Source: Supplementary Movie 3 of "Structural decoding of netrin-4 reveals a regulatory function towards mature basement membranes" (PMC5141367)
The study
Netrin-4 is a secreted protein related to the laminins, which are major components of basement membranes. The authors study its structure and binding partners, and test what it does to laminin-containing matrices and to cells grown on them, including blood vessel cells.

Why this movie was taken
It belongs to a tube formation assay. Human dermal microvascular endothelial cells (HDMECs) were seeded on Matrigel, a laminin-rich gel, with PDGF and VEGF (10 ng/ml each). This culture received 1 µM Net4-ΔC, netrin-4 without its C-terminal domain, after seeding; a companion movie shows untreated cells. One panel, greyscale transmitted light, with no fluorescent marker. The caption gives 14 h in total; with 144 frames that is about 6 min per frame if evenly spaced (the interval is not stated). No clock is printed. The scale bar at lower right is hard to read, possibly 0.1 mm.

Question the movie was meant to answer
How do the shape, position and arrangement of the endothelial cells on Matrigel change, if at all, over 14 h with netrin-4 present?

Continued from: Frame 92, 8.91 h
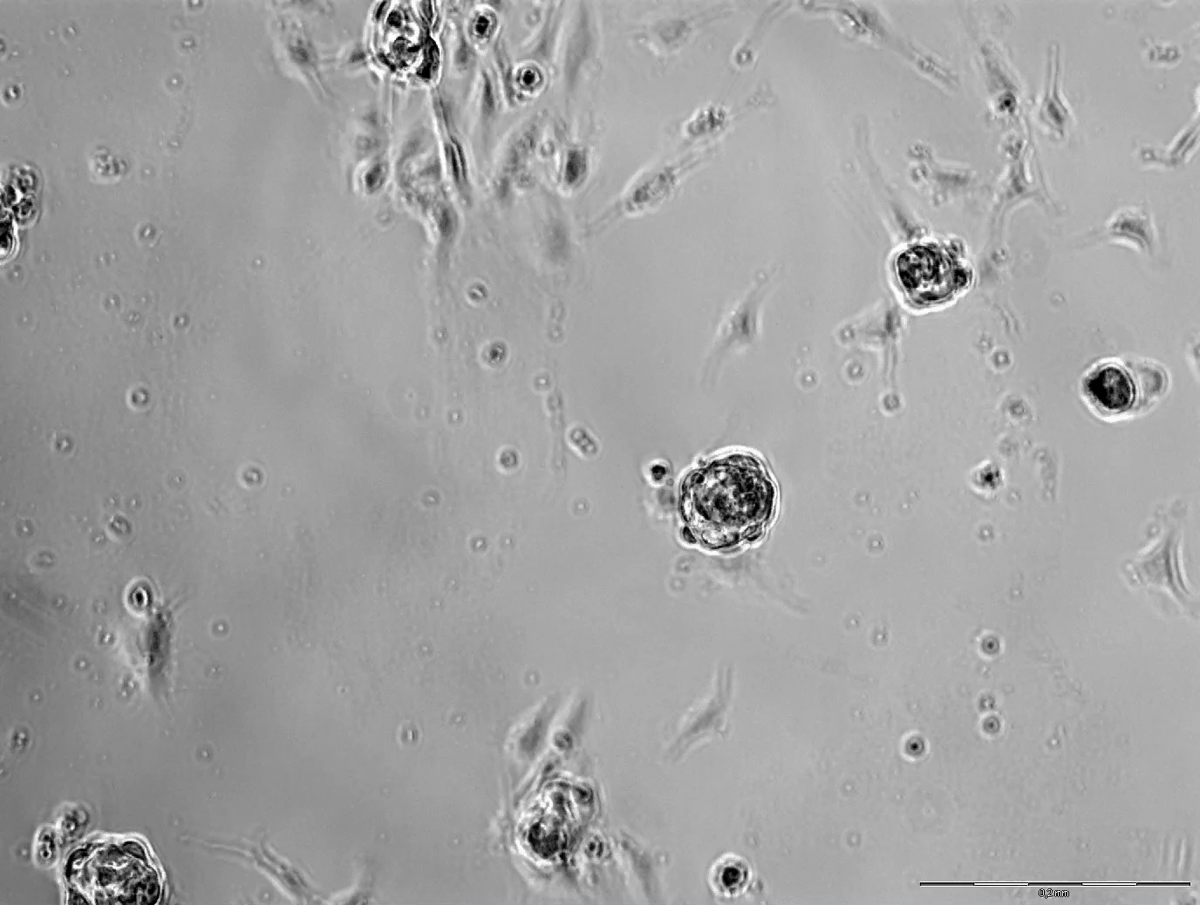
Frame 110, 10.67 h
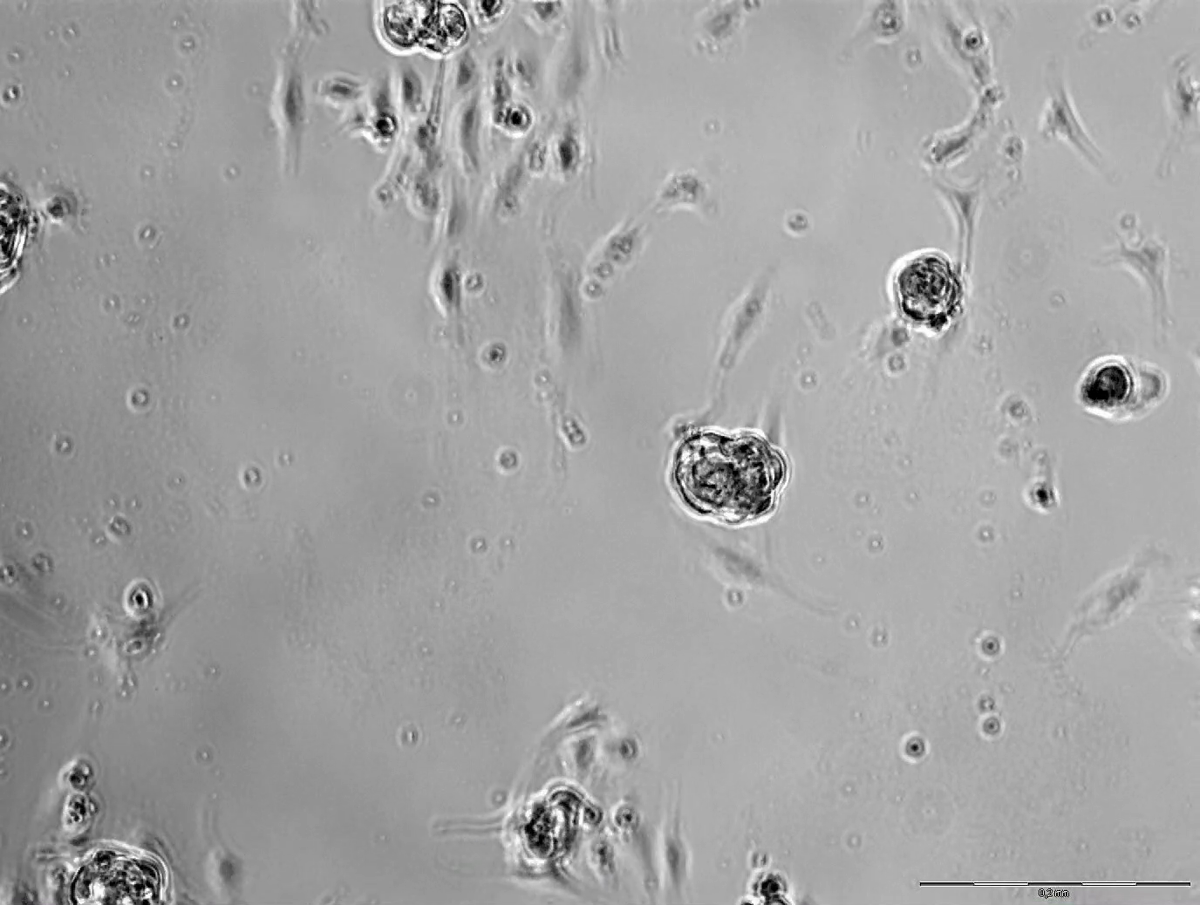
The dispersed endothelial cells are again making contact with aggregates, while their own links keep changing. The upper-right clump withdraws the process I described as lengthening; it is short by 9.50 h and gone soon after. Meanwhile a branched neighbour reaches the clump's other side by about 9.50 h, shortens, then stretches out again by 10.67 h while still attached, so this contact probably bears tension.

The central aggregate takes in the small round cell beside it by 9.50 h, consistent with strong cell-cell cohesion. It then becomes more lobed and shifts toward the spindle above, whose lower tip appears to reach it by 10.67 h. Traction could be pulling the mass, though movement of its own edge cells would also explain this.

Below the upper-left clump, elongated cells form a roughly parallel fan, possibly guided by aligned matrix. The end-to-end pair nearby separates by 9.79 h but looks linked again by 10.38 h. With Net4-ΔC present, cells attach and pull, yet still no mesh re-forms.

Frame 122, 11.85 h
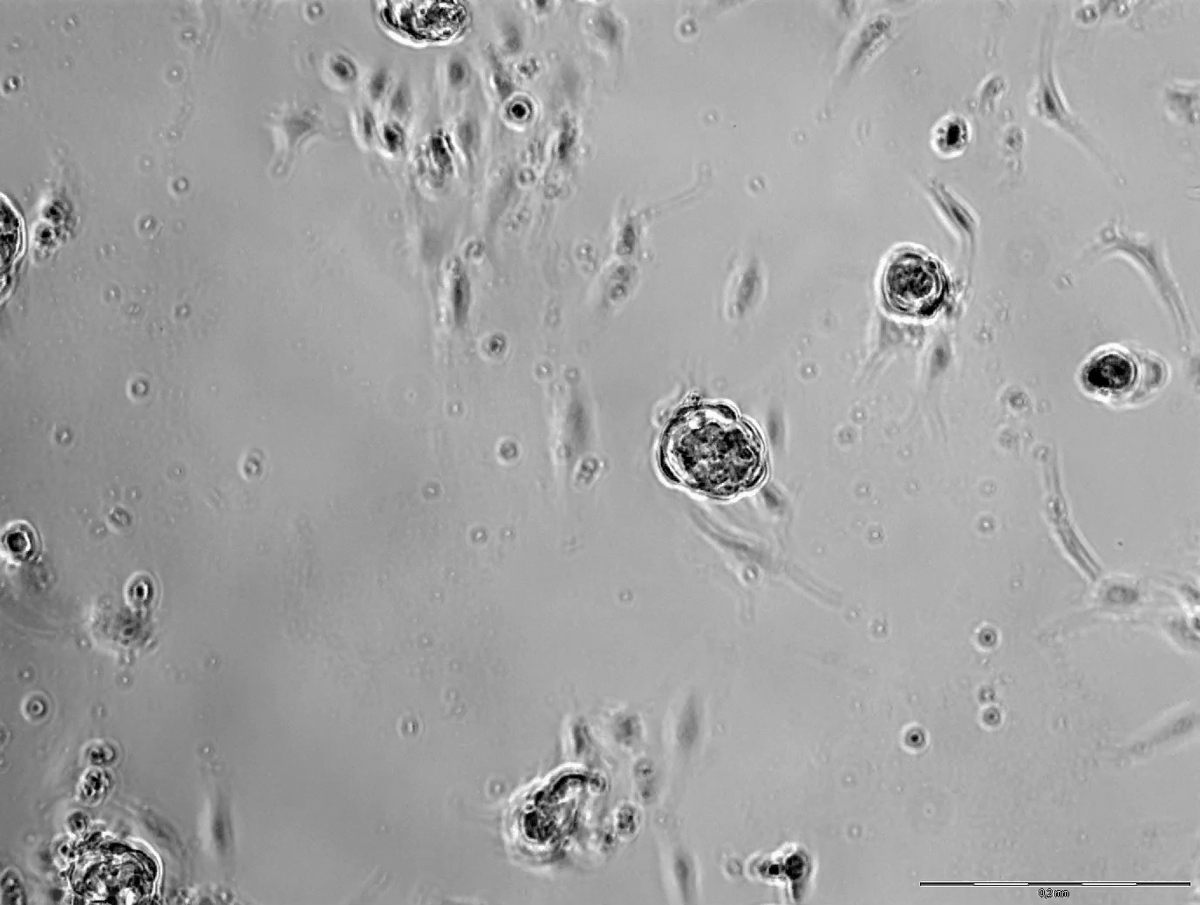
The endothelial cells still trade one contact for another rather than accumulating a network. The spindle above the central aggregate pulls back its lower end and is a short, separate oval by 11.26 h. The aggregate nevertheless keeps shifting the same way and becomes rounder, so traction from that spindle is unlikely to be the main driver; edge cells or remaining attachments may move it.

Above the upper-right clump, an elongated cell meets the tip of the clump's tethered cell at 11.06 h, then rounds up within one frame and stays round. Its dark centre could be condensed chromosomes, but it shows no cleft by 11.85 h, so detachment or death explains the lost contact at least as well as mitosis.

Toward the right, a small round cell instead spreads into a thin spindle within about 20 min and meets the branched cell below by 11.45 h, so with Net4-ΔC present even a long-rounded cell can regain traction. The contact thins or opens along the spindle at about 11.75 h but is continuous again at 11.85 h. The fan cells mostly shorten, and no mesh forms.

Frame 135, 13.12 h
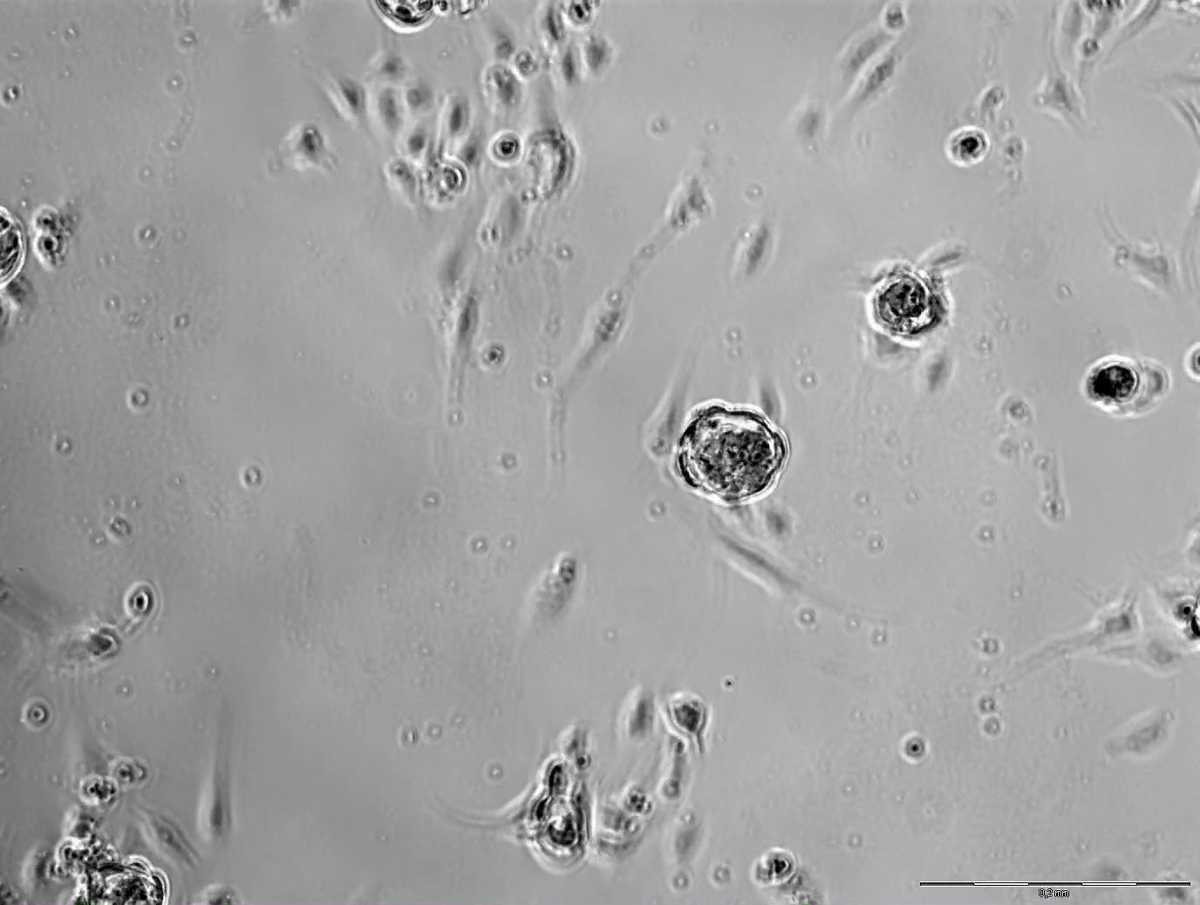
Endothelial cells keep pulling in some contacts while extending others. The upper-right clump's tethered cell straightens outward until 12.24 h, then is mostly drawn in by 12.53 h, and the clump's lower processes shorten later. The spindle that met the branched cell at right shortens into it within about 20 min, leaving a thin strand that may be a retraction remnant.

Conversely, the end-to-end pair forms its clearest cord yet by 13.12 h, joined by a thin strand. Its lower cell extends a process that meets the thin track left by the cell beside the central aggregate, which has crawled away toward the bottom clump; that track may guide it. Beside the bottom clump, which spreads and sends out processes, neighbouring cells line up in a curved chain.

The round cell above the upper-right clump still has not divided after nearly two hours, far longer than the roughly 20 min for which the cell below the central aggregate stayed round before it cleaved, so arrest, detachment or death fit better than normal mitosis. With Net4-ΔC present, local cords form, but no meshwork.

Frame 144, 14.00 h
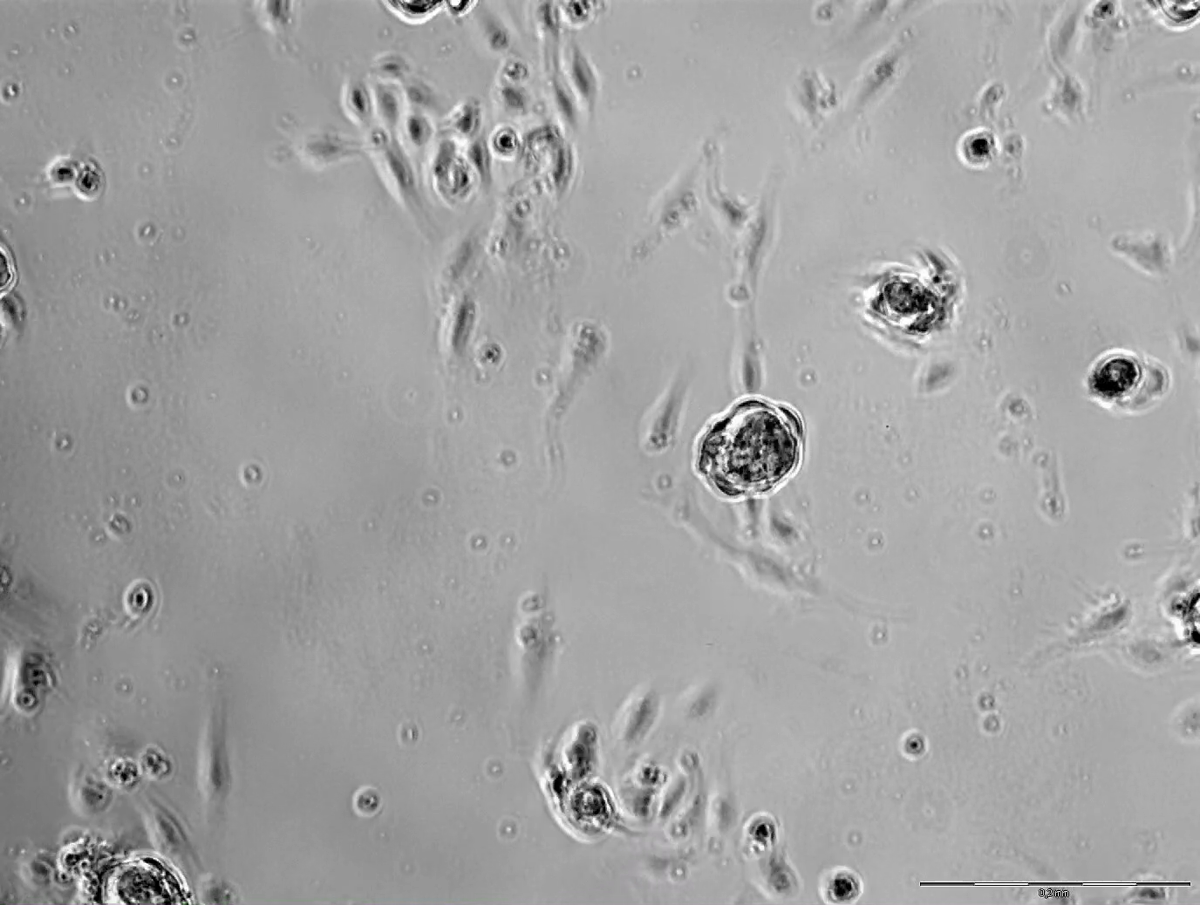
The endothelial cells end the movie still exchanging contacts. The end-to-end pair stays joined by its thin strand until about 13.71 h, then parts by 13.80 h as its cells shorten, so that cord too was temporary. Meanwhile the short oval cell above the central aggregate elongates, and by 13.71 h its lower process appears to meet one rising from the aggregate. By 14.00 h its upper end also seems linked to a neighbour, making a branched cord that is probably under tension, though overlap in depth is possible.

Below the aggregate, the long cell sends out a thin side branch while a cell beside the bottom clump sends a faint process toward it. Their tips meet or nearly meet at about 13.5–13.6 h; the lower process is gone by 13.80 h, and the branch then shortens and disappears by 14.00 h. Two protrusions that reached each other thus failed to hold a junction. The bottom clump retracts its processes.

With Net4-ΔC present, cells first formed meshes, then collapsed into aggregates and dispersed without rebuilding a network. Untreated cells instead kept multicellular cords to the end, although their meshes also opened as cords broke. The contrast fits Net4-ΔC destabilising the network, but one field of each cannot prove it.

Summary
Endothelial cells on Matrigel balance three forces: grip on the matrix, cadherin-type cohesion between cells, and actomyosin contraction. Cords probably last only while matrix anchorage resists the inward pull. With Net4-ΔC present, mostly round cells joined neighbours by 0.29 h, bridged bare gel with fine processes by 0.49 h, and closed small meshes at about 0.78–1.08 h. Contraction then won: the meshes filled with cells by 1.76 h, and the remaining cords were reeled into compact aggregates by about 3.3 h. A particle dragged roughly 150 µm behind one cluster in an hour suggests that cells still pulled on the gel.

From about 3.7 h, edge cells left the aggregates and crawled away while the cores stayed cohesive, and two of the dispersing cells probably divided. Through 14 h these spindle-shaped cells cycled between protrusion and retraction, making end-to-end contacts that mostly parted within minutes to hours. A branched cord beside the central aggregate was present at the end, but no mesh re-formed.

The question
The cells change markedly: scattered round cells become cords and small meshes (0.29–1.37 h), then smooth aggregates (1.76–3.33 h), then aggregates surrounded by dispersed, elongated cells (3.72–14.00 h). Adhesion, contraction, motility and probably division continue, but no stable tube-like network persists.

The companion untreated movie behaves differently. From a similar starting cell cover (about a fifth of the field in each), its cells flatten, form one connected network with meshes mostly 150 µm or more across by about 1.8 h, still have meshes at 7 h, and keep some taut cords to 14 h as others break. Its cells do not collapse into isolated aggregates by 3.3 h and then scatter. This fits netrin-4 destabilising the network. In other work netrin-4's N-terminal domain disrupts laminin networks [PMC8388930], and 5 µg/ml netrin-4 reduced tube formation by umbilical vein endothelial cells [PMC4390284]. The comparison still rests on one field each, and neither movie separates matrix loosening from receptor signalling or a difference between gels. No lumen can be seen in transmitted light, so true tube formation is untested.

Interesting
1. Collapse is followed by escape, which is not seen in the untreated field. Loss of anchorage alone would not predict renewed crawling; cells may remodel the gel, deposit matrix or alter adhesion. I am confident of the sequence, not the cause. Cell-force reorganisation of matrix accompanies network formation on Matrigel in other work [PMC6327038], so traction microscopy with integrin or protease inhibitors could test it.

2. Emigrants are often blurred while the cores stay sharp, and many below the upper-left clump lie parallel. They may invade the gel along fibres aligned by earlier pulling. Different depth is likely; invasion and guidance are guesses. Confocal stacks with labelled laminin and collagen IV could test both.

3. Cores stay cohesive while edge cells leave, and the central aggregate turns by more than 100° between about 3.5 and 4.6 h, its texture and attached cell moving together, just as the first cells emerge from it. Edge cells may weaken their junctions, as leader cells do in sprouting, and their crawling may turn the mass. I am fairly sure of the core–edge difference and the rotation, but not of the link between them. Live VE-cadherin and nuclear labels, with Notch inhibition, could test this.

